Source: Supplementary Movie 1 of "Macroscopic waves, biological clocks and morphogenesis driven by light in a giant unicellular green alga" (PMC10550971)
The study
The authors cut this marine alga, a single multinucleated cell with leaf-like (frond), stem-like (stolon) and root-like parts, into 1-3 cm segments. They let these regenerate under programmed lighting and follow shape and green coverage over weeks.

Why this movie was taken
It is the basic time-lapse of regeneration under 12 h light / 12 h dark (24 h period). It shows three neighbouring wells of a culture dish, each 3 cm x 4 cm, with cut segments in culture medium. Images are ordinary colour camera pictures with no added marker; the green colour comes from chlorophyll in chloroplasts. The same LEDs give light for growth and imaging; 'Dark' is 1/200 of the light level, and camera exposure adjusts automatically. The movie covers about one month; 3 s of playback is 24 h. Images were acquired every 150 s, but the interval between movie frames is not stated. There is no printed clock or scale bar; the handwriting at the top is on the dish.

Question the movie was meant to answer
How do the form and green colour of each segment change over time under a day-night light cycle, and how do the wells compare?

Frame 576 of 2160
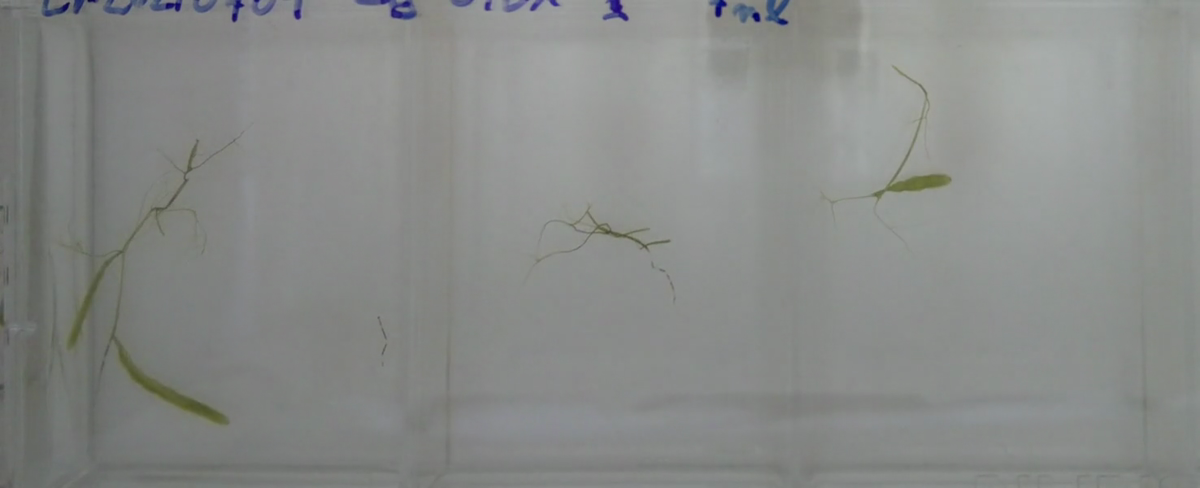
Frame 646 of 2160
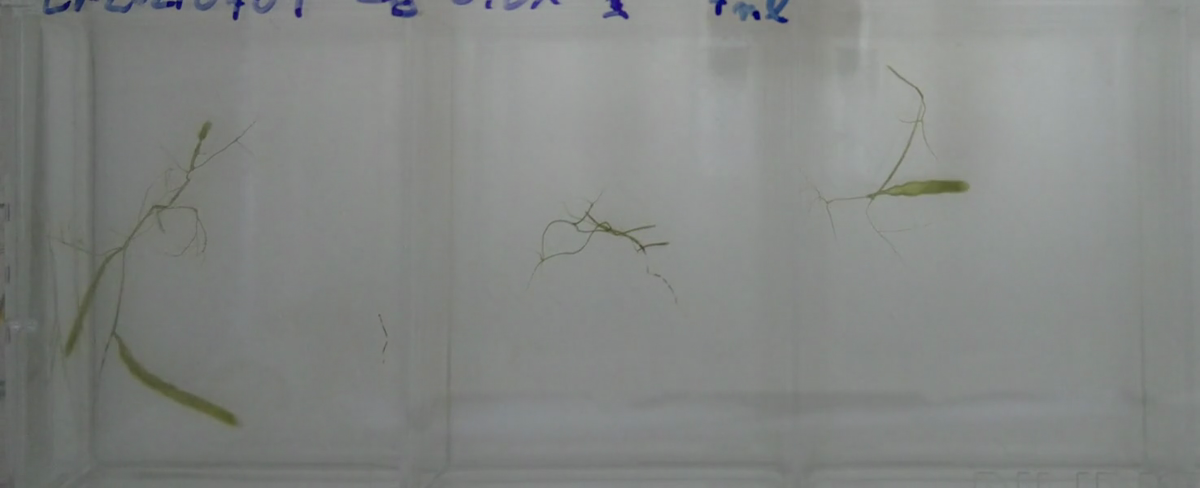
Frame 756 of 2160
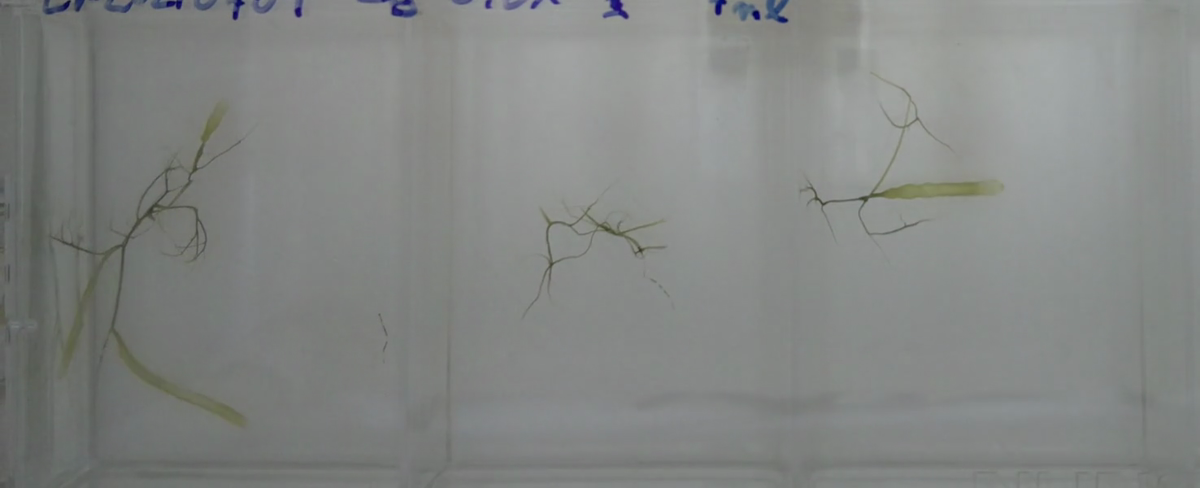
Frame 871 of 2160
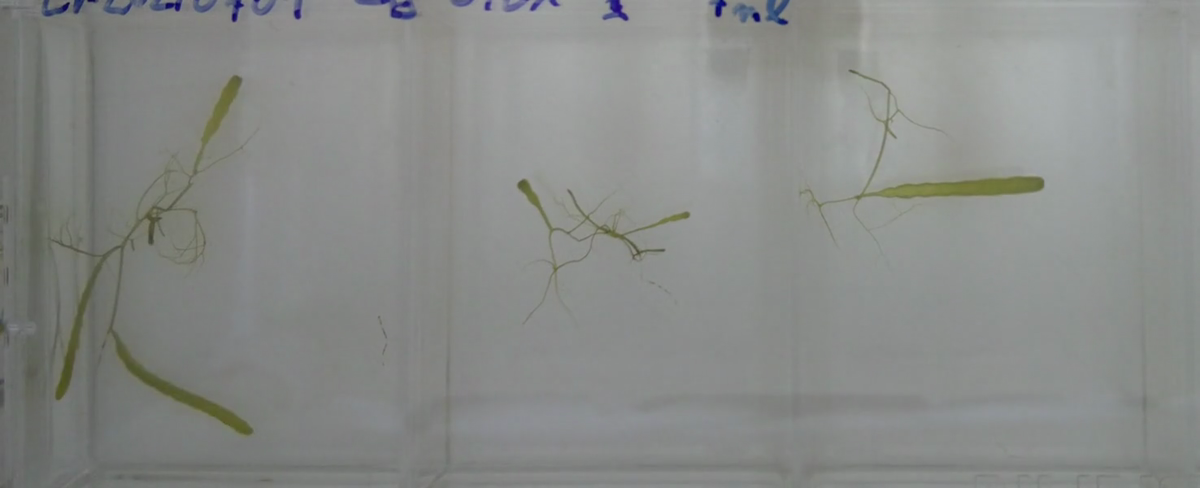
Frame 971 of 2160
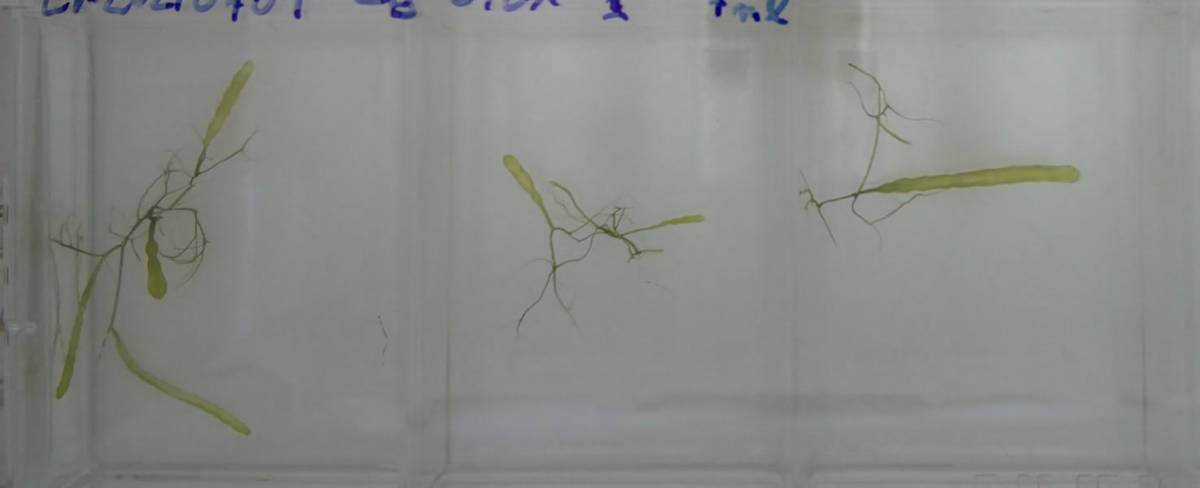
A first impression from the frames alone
Both legs of the daily chloroplast trip seem to start before the light changes. The brighter and greyer image phases alternate about every 36 frames. Late in the brighter phase, stalks and nodes darken while blades are still full (frame 1041). The distal blades then clear quickly around the change to grey (1901 to 1909; 1478 to 1481). Refilling also starts inside the greyer phase: blades are empty at 493 and 1355 but well filled at 576, 646, 1366 and 1436, while the images are still grey. A simple 'light pulls, dark releases' response would not give early moves at both transitions. A clock is an inference. A slow response with a fixed delay, or response to the 1/200 residual light, would look the same under a constant 24 h cycle.

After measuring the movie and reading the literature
Green tide turns before lights change
In this giant single-celled alga the green material usually starts draining out of the blades before lights-off and flowing back before lights-on (both in 40 of 51 well-days under the stricter test); this is the headline result of the source paper, and the movie alone cannot show that a clock causes it.

What cannot be decided comes first: this movie has one unchanging 24 h cycle, so it cannot tell an internal clock from a fixed delay after each light step. Constant light or shifted light is needed, and no other movie exists.

What is seen is clear. The alga fills its blades with green by day and packs it into the stalks by night, and both trips usually begin early. The dish brightness switches every 36 frames, so one frame is 20 min and the kept frames are 80 min apart. I compared samples within a single light phase, in regions chosen from the previous day. Blades drained before lights-off and refilled before lights-on on 40 of 51 well-days (16, 10 and 14 of 17 in the three wells). Stalks did the opposite on 38 of 51. With regions from the same day the count is 53 of 54 for each, but that choice is less independent.

Typical leads are about 1-5 h before lights-off, depending on the well, and about 2-4 h before lights-on. The range is wide because each switch falls between two kept frames. By eye the same is seen in frames 1009-1081, 1417-1481 and 1873-1941.

Some measurements go against a clean statement. Well 2 fails the stricter test on 7 of 17 days, and its refill reached half-way in only 11 of 19 cycles. A null test in early light fires in 7 of 51. The camera is not the cause: dish handwriting stays flat within each phase while well 1 blades fall from 0.33 to 0.24.

The cause comes from the source paper. Rhythms persist for weeks in constant dim light and a near-24 h component survives 1.5 h and 3 h cycles. That supports an oscillator set by light. Its amplitude is small in dim light, it becomes intermittent in bright light, and a reviewer noted that a damped oscillator is possible.

The finding is also the paper's own headline: its introduction says the waves start toward day before dawn and toward night before dark, and Fig 1e plots the cycle. I viewed all five figures and all five supplementary figures; none plots blades and stalks separately. The nearest other paper opened describes pre-dawn return in Halimeda. What is left is a detail: timings by organ. A possible lights-off surge weakened under independent regions, to 36 of 49. The observation stands for these three wells, and it is already published.

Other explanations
1) Fixed-lag response to the previous light step (about 7-9.5 h after on, about 8 h after off). Fits this movie equally well. The paper's constant-light rhythm and near-24 h peak under short cycles argue against it as sole cause. Probability 0.05.
2) Response to the 1/200 residual light in 'Dark'. Could help night refilling, but does not explain draining in full light. Not testable here. Probability as sole cause 0.01.
3) Camera exposure or colour artefact. The handwriting steps by about 0.01-0.015 at the switch and is flat within phases; all counts compare samples within one phase, and emptying is spatially graded. Probability 0.01.
4) Pigment or thickness change instead of movement. Stalks gain while blades lose, which favours movement, but late-light stalk gain was found in only 38 of 51 well-days with previous-day regions. Probability 0.01.
5) A direct lights-off trigger added to the clock. Compatible with the main explanation; unresolved at 80 min sampling.

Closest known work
PMC10550971 (source, opened): same finding on both legs, same movie, plus the constant-light and changed-period experiments. Left as new here: only the split into blade and stalk timings with per-well counts, a detail and not a new result.
PMC3130027 (Halimeda macroloba, opened): its introduction, citing Drew and Abel 1990/1992, says chloroplasts withdraw in the dark and return just before dawn, 'largely a response to light' with an endogenous rhythm as well. Same: pre-dawn return in a related siphonous alga. Differs: within segments, and its own data concern greening of new segments from dusk. Drew and Abel were not opened.

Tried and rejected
Whole-well red density was too mixed as a stalk measure; replaced by separate blade and stalk regions. First area script failed on memory. An earlier lead estimate of 3.5-4 h before lights-on was too precise, since the switch lies somewhere between two kept frames; now about 2-4 h. The idea of a drain-refill asymmetry weakened when regions were chosen independently. Literature searches found no closer paper than the source and Halimeda.

